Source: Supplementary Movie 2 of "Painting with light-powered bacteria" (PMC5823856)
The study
The authors use Escherichia coli carrying proteorhodopsin, a proton pump driven by green light. In sealed, oxygen-depleted chambers the cells depend on green light to swim. A digital mirror device projects patterns of green light onto the cells, and the authors study how the cells respond. The strain is probably AD10, a smooth swimmer lacking the ATP synthase (unc) genes; it is not named for this movie.

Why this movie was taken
A 'UoE' light pattern (strokes about 90 µm wide) had been projected for about 9 min, with the letters lit and the surroundings dark. The mask was then inverted, so the letters are dark and the surroundings lit. The movie covers the first 40 s after inversion. Single panel, phase contrast, 10× objective, no fluorescent marker; imaging light is long-pass filtered (630 nm) so it does not drive the pump, and the green pattern is not itself shown. The chamber is about 20 µm deep. Frames are 0.5 s apart, played at 5× real speed, with a clock at top left; one pixel is 1.4 µm.

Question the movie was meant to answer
Does the distribution of cells change after the light pattern is inverted, and if so where and how quickly?

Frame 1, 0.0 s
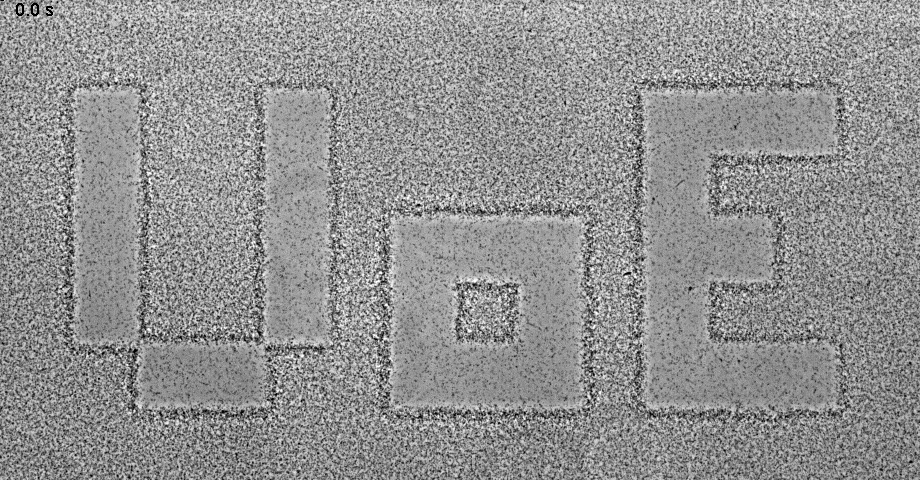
The cells are *E. coli* packed in a sealed chamber about 20 µm deep, where oxygen is depleted and respiration can no longer energise their membranes. Proteorhodopsin takes over: under green light it pumps protons out, and the resulting proton-motive force turns the flagellar motors. If this is AD10, cells without the ATP synthase cannot use ATP to sustain that force in the dark, so swimming should stop within a second of losing light (PMC6534614). Smooth swimmers do not tumble, so no chemotactic steering is needed to make a pattern.

The population still carries the imprint of nine minutes of the old mask. Cells have largely emptied the previously lit letters, leaving scattered individuals, probably mostly non-motile or stuck. Outside, cells remain crowded, densest in a rim roughly 10–15 µm wide along every edge, including inside the enclosed square of the "o", though phase halos may sharpen this border. The rim fits swimmers crossing into darkness and stalling within a short distance, with few able to return.

Inversion now powers the stalled cells outside and cuts power inside the letters. The test is whether the rim disperses and sends cells inward, and how fast. One frame cannot show who is swimming.

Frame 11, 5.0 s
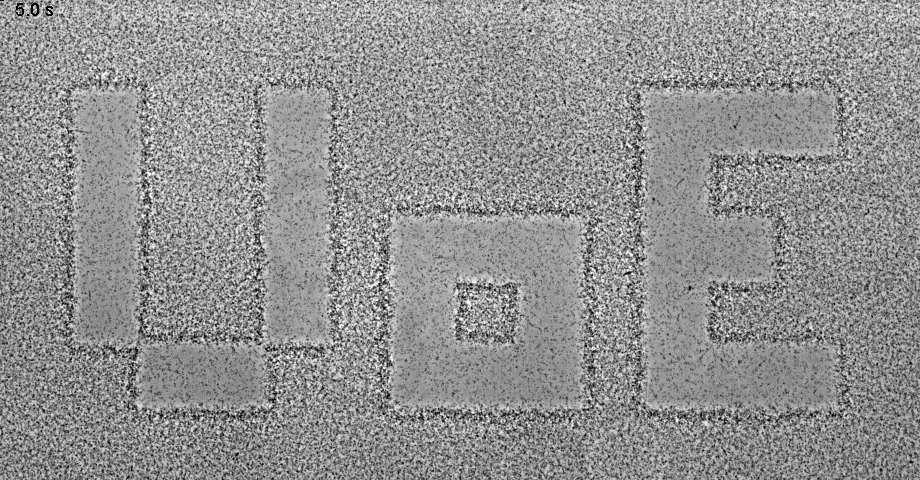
The newly lit cells have begun to creep but have barely redistributed. Motion above passive jiggling is measurable across the lit crowd by 2–3 s and averages only about 0.5 µm/s at 5 s, while the dark letters show no such rise. The crowded rim still outlines every letter, including the enclosed square of the "o", and the emptied strokes have not filled; by 5 s the rim has lost only about a sixth of its contrast and looks slightly more ragged.

That slow start is informative. AD10 at full light power swims at nearly 30 µm/s (PMC6534614), so a population restarting at full speed would already have erased these edges. A late mask switch is unlikely to explain it, because the cells begin moving almost at once and then speed up smoothly. The motors or the membrane voltage probably recover slowly: in other work, motors whose voltage was restored started after a delay and regained speed in steps, although whether stator units leave the motor when the force collapses is disputed (PMC8076557).

Inside the now-dark letters, most scattered cells hold their places to within about 2 µm, supporting the idea that they do not swim.

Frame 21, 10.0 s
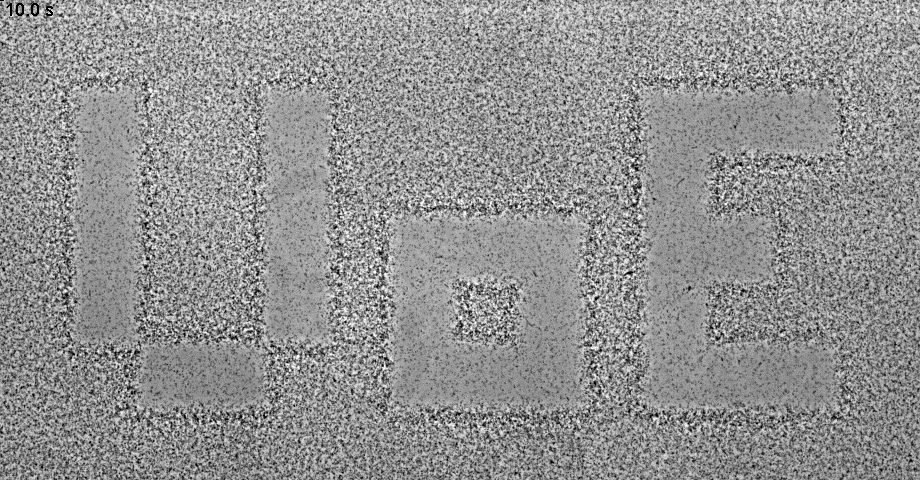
The newly lit cells are picking up speed, and the old rim is coming apart. Inside the enclosed square of the "o", the dense border merges with the less crowded centre between about 6 and 10 s, leaving one fairly even crowd. Along the outer edges the rim becomes broader, patchier and more ragged, and its densest part shifts a few micrometres away from the letters; its contrast has fallen by more than half since inversion. The average swimming speed has roughly doubled since 5 s, to about 1 µm/s. That is still slow, but enough to smear a 10–15 µm rim over several seconds, which passive diffusion could not do. The gradual gain fits motors regaining torque, or membrane voltage building up slowly; the movie does not separate these.

Crowded cells across the lit surroundings also look coarser and more clumped, probably because swimmers are reorienting and changing depth. When this pattern was first projected onto evenly spread cells, the lit strokes coarsened in the same way as their cells restarted.

The letters have hardly filled: their margins have moved inward by only about 2 µm, and no new band is clear inside them. Many scattered cells within the strokes still hold their places.

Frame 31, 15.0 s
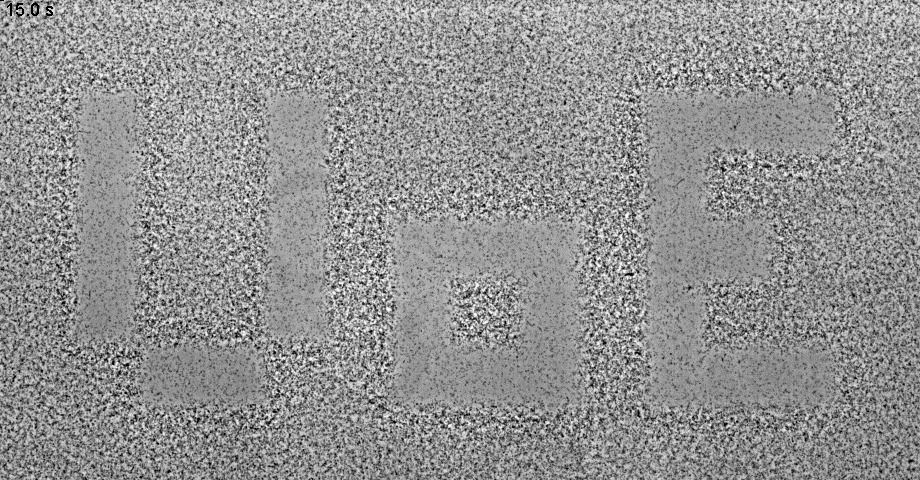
The restarted swimmers are now spreading the old rim out into the lit surroundings. Along the outer edges of the letters, the narrow crowded line seen at 10 s loosens steadily into a broad, patchy band several tens of micrometres wide, although traces persist, as below the upper arm of the "E". Cells heading away from the letters stay powered by proteorhodopsin and can keep going. Their average speed goes on rising, to between 1 and 2 µm/s, so recovery is gradual and unfinished, though individual tracks cannot be followed here.

Cells heading into the letters have not got far. The margins creep inward by another 2 µm or so, about 4 µm in total, so the strokes narrow slightly and the enclosed square of the "o" expands a little, with ragged borders. Loss of proton-motive force within a second of leaving the light, as reported for AD10 (PMC6534614), would give such shallow entry. At these low speeds, however, few cells have had time to cross far anyway, so shallow entry is not yet strong evidence for rapid stopping. No distinct new band has built up inside, and recognisable cells within the strokes still hold their places.

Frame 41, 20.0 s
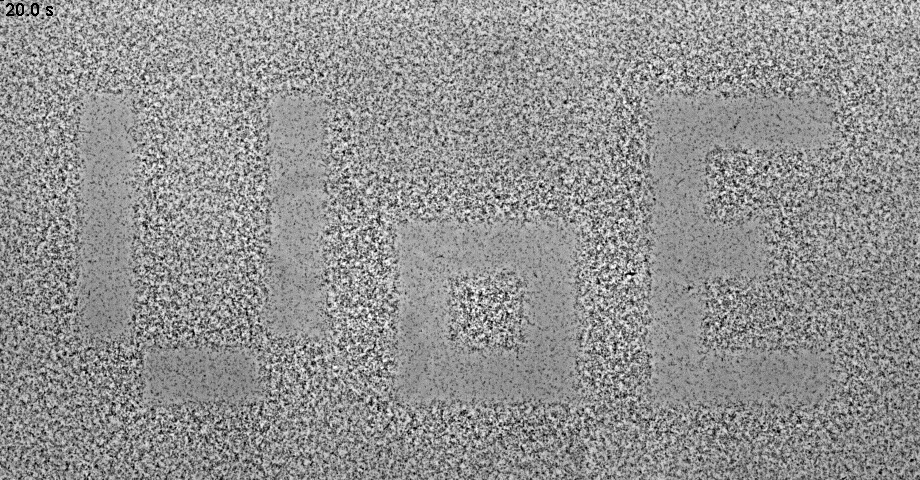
The swimmers have now erased the old rim. Its last line-like remnants, below the upper arm of the "E" and beneath the "o", break up over this interval, and the former rim cells merge into a broad zone around the letters. Cells between neighbouring letters still look coarser than those farther out. Former rim cells may keep that zone more crowded, but texture is not a cell count: it also coarsens when evenly spread cells restart. Swimmers average only about 1.5–2 µm/s and are still speeding up, so they have had time to mix across the rim but not across the wider field.

Invasion of the dark letters remains slow. The strokes narrow by about another 2 µm per side, and their margins are ragged with cells just inside. Arrivals probably lose proton-motive force and stall there, so the edge acts as a one-way trap. The slight advance could reflect faster swimmers coasting farther as their motors recover, or light spilling over the mask edge. A separate new rim is still not distinct, and the scattered cells deep inside the strokes only jiggle about their places.

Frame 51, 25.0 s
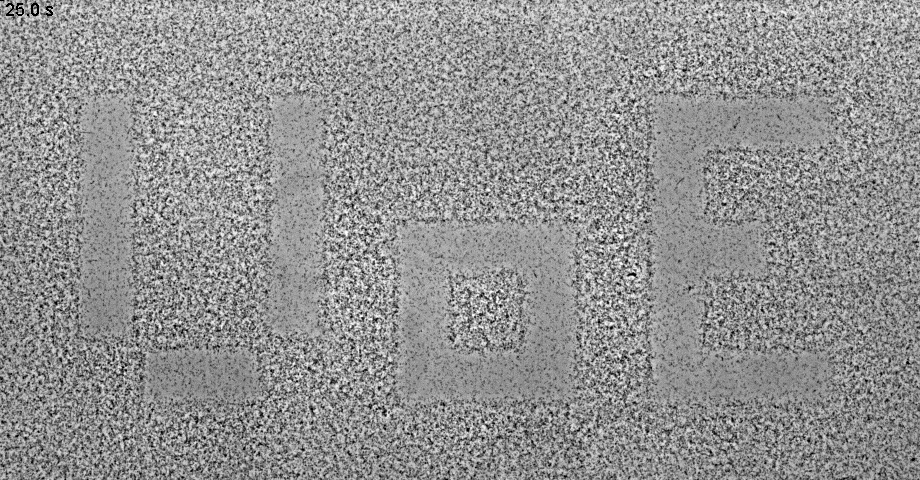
The dark letters are now collecting cells at their edges, while the lit crowd outside goes on mixing. The strokes narrow by another 2–3 µm per side, most visibly at the ends of the "U" base block and the middle arm of the "E". Along several margins, including the top of that block, a thin row of small, distinct cells is beginning to show just inside the border. This is the first hint of a new rim on the dark side, though phase contrast at the density step may exaggerate it. It fits swimmers losing proton-motive force as they cross and stopping within a short distance, with later arrivals stalling on top of them.

Outside, no trace of the old rim stands out, but cells between the letters remain coarser than those farther out. The lit swimmers are still accelerating, to roughly 2–3 µm/s on average, far below the nearly 30 µm/s that AD10 reaches at full light power (PMC6534614). Their motors are therefore still recovering, and slow swimming as well as distance limits how far the crowd has evened out. Scattered cells deep in the strokes do not swim and do not grow noticeably in number, so few swimmers penetrate that far.

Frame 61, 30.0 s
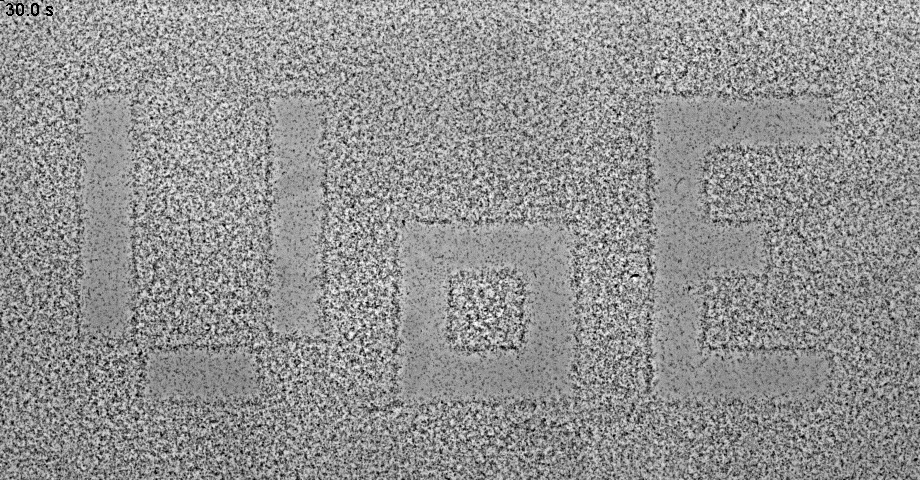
The swimmers are now building a new rim where light meets dark, confirming the hint seen at 25 s. Above the "o", a broken row of dark cells joins by about 28 s into a nearly continuous line only a few micrometres thick, and similar lines mark the top of the "U" base block and the lower edge of the square enclosed by the "o". Cells arriving from the lit side probably lose proton-motive force, stop and stack up through the chamber depth, since stalled cells cannot swim back out. Phase contrast at the density step may darken the line, but its growth over seconds argues for real accumulation.

The margins advance by only about 2–3 µm and look straighter, so arrivals mostly thicken the border rather than fill the letters. Cells deeper inside remain scattered and do not swim.

The enclosed square keeps the coarse texture it gained as its cells restarted, slightly stronger at 30 s. Loss of swimmers to its dark edges could contribute, but evenly spread cells also coarsen for a while when light first powers them, so reorientation and clumping are likelier causes.

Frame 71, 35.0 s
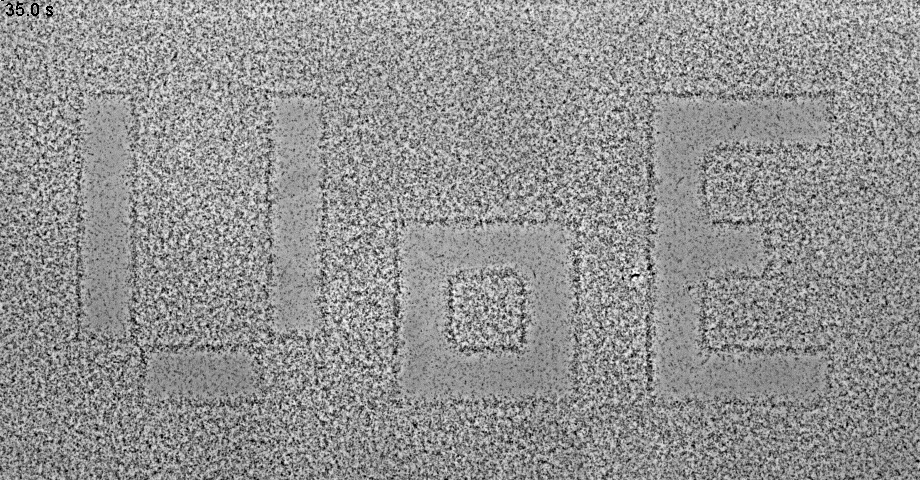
The swimmers are now outlining almost the whole dark pattern with stalled cells. The rim that was patchy at 30 s becomes a dark line a few micrometres thick along the tops of the "U" arms, the top and inner edges of the "E", and all four sides of the square enclosed by the "o". It strengthens gradually, as expected if each crossing swimmer loses proton-motive force, stops and is not exchanged for a returning one. The line itself stays almost fixed while the strokes narrow by another 2 µm or so per side, at much the same pace as before, so a few cells still settle just beyond it. Swimmers in the light now average roughly 2.5–4 µm/s. Over several seconds they could cross well into the strokes if they kept their power, yet the interior still holds only its scattered cells. This makes rapid stopping near the mask edge more convincing than it was when swimming was slower.

On the lit side, cells in the enclosed square and between the letters now look finer and less clumped. Swimmers are probably dispersing more evenly through the depth, perhaps with some loss to the rim; phase contrast cannot give their number.

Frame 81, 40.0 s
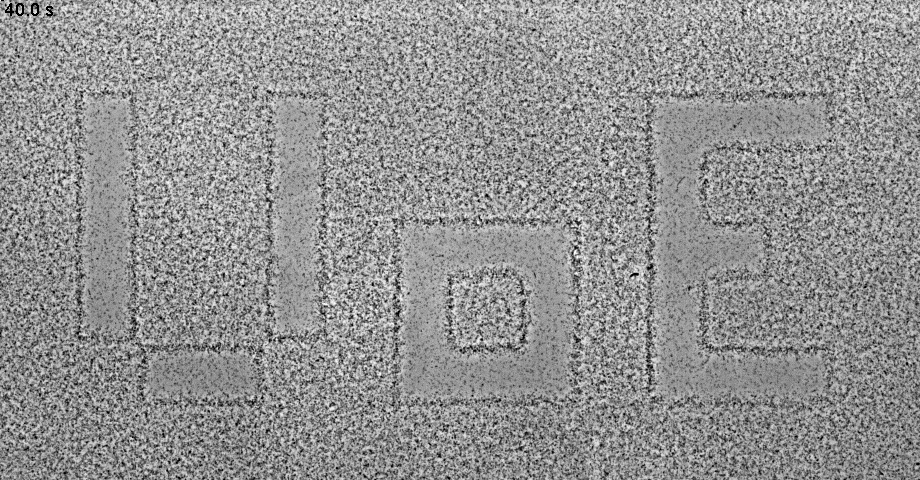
The swimmers have now drawn a nearly closed outline of stalled cells, roughly 5–8 µm thick, around the dark letters. Its growth has become uneven: it still strengthens along both sides of the "U" arms, on one flank of the "o" and beneath it, where separate dark clusters link up, but it changes little elsewhere after about 36 s. The supply of cells may be slowing there, or phase contrast may no longer register further stacking. Lit swimmers are still moving at about 2.5–4 µm/s, so more should keep arriving.

A thin fringe of cells lies between the line and the emptied interior, and the margins advance by about another 2 µm per side. The fringe probably comes from faster late arrivals coasting a little farther, stray light past the mask edge and passive drift of stalled cells. Cells deeper inside remain scattered, jiggling by a few micrometres without swimming.

So inversion changes the distribution mainly at the edges: the old rim dissolves by about 20 s, and its replacement appears from about 25 s, some 14 µm farther into the letters. The strokes stay largely empty because stalled cells cannot carry the crowd inward; filling them by passive diffusion would take far longer than this movie.

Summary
In this oxygen-depleted chamber, *E. coli* swim where green light drives proteorhodopsin. The pump builds the proton-motive force that turns the flagellar motors. If the strain is AD10, it lacks ATP synthase, so ATP cannot sustain that force in the dark. Swimmers therefore leave lit regions and stall just beyond the edge.

At 0 s nine minutes of this one-way export have emptied the letters and left a crowded rim outside them. The re-powered cells start to creep within 2–3 s and speed up throughout the movie, from about 0.5 µm/s at 5 s to about 1 µm/s at 10 s and roughly 2.5–4 µm/s by the end. The old rim therefore changes little until about 5 s, has lost more than half its contrast by 10 s and is gone by 20 s. Over the whole movie the letter margins creep inward steadily, by roughly 15 µm per side. From about 25 s cells collect near the new margins. They form broken lines by 30 s and a nearly closed outline by 40 s, while the stroke interiors stay nearly empty. The gradual recovery probably reflects motors regaining torque, though slow build-up of membrane voltage would look the same.

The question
Yes, the distribution changes, mainly within a few tens of micrometres of the light–dark edges. The 0, 10 and 20 s frames show the old rim breaking up, and the 30 and 40 s frames show a new rim growing about 14 µm farther into the letters. The first clear change in the rim takes 5–10 s, and the exchange of rims takes about 40 s. The letters are not refilled; in the time-lapse of the same experiment that takes many more minutes.

The movie answers where and roughly when clearly, but the mechanism and amounts only partly. Individual swimmers cannot be tracked, so speeds are population averages, and phase contrast does not give cell number. A late mask switch is unlikely to explain the lag, because motion begins almost at once and rises smoothly, as it also does when this pattern is first projected. At 40 s the rim is still strengthening in places and the margins are still advancing, so the endpoint is unknown.

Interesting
The cells restart slowly but seem to stop quickly. Even after 40 s they swim at only about a tenth of the nearly 30 µm/s that AD10 reaches at full light power, whereas AD10 is reported to stop in well under a second (PMC6534614). In other work, motors given back their voltage also start after a delay and speed up in steps, though whether stator units leave the motor is disputed (PMC8076557). I am confident of the slow restart, moderately confident of the fast stop, because slow swimmers enter the dark only shallowly anyway, and less sure of the cause. Tracking cells or tethered motors with a recorded light trigger, alongside a voltage reporter, would test this.

The old and new rims lie on opposite sides of the same mask edge. The authors' outline of the "o" in the time-lapse falls between them, with each rim some 5–10 µm from it on its own dark side. That offset may combine stopping distance, stray light and passive drift. Confidence is fairly good for the placement and moderate for the cause, because phase halos blur the edge. Recording the green pattern and comparing strains with and without ATP synthase would test it.

Scattered cells remain inside the strokes throughout. Nine minutes of light there did not clear them, and they only jiggle by a few micrometres in the dark, so some may be stuck but many probably float freely without swimming. I am fairly sure they are non-swimmers, but not why. Relighting the letters with flagellar and proteorhodopsin labels would separate these possibilities.

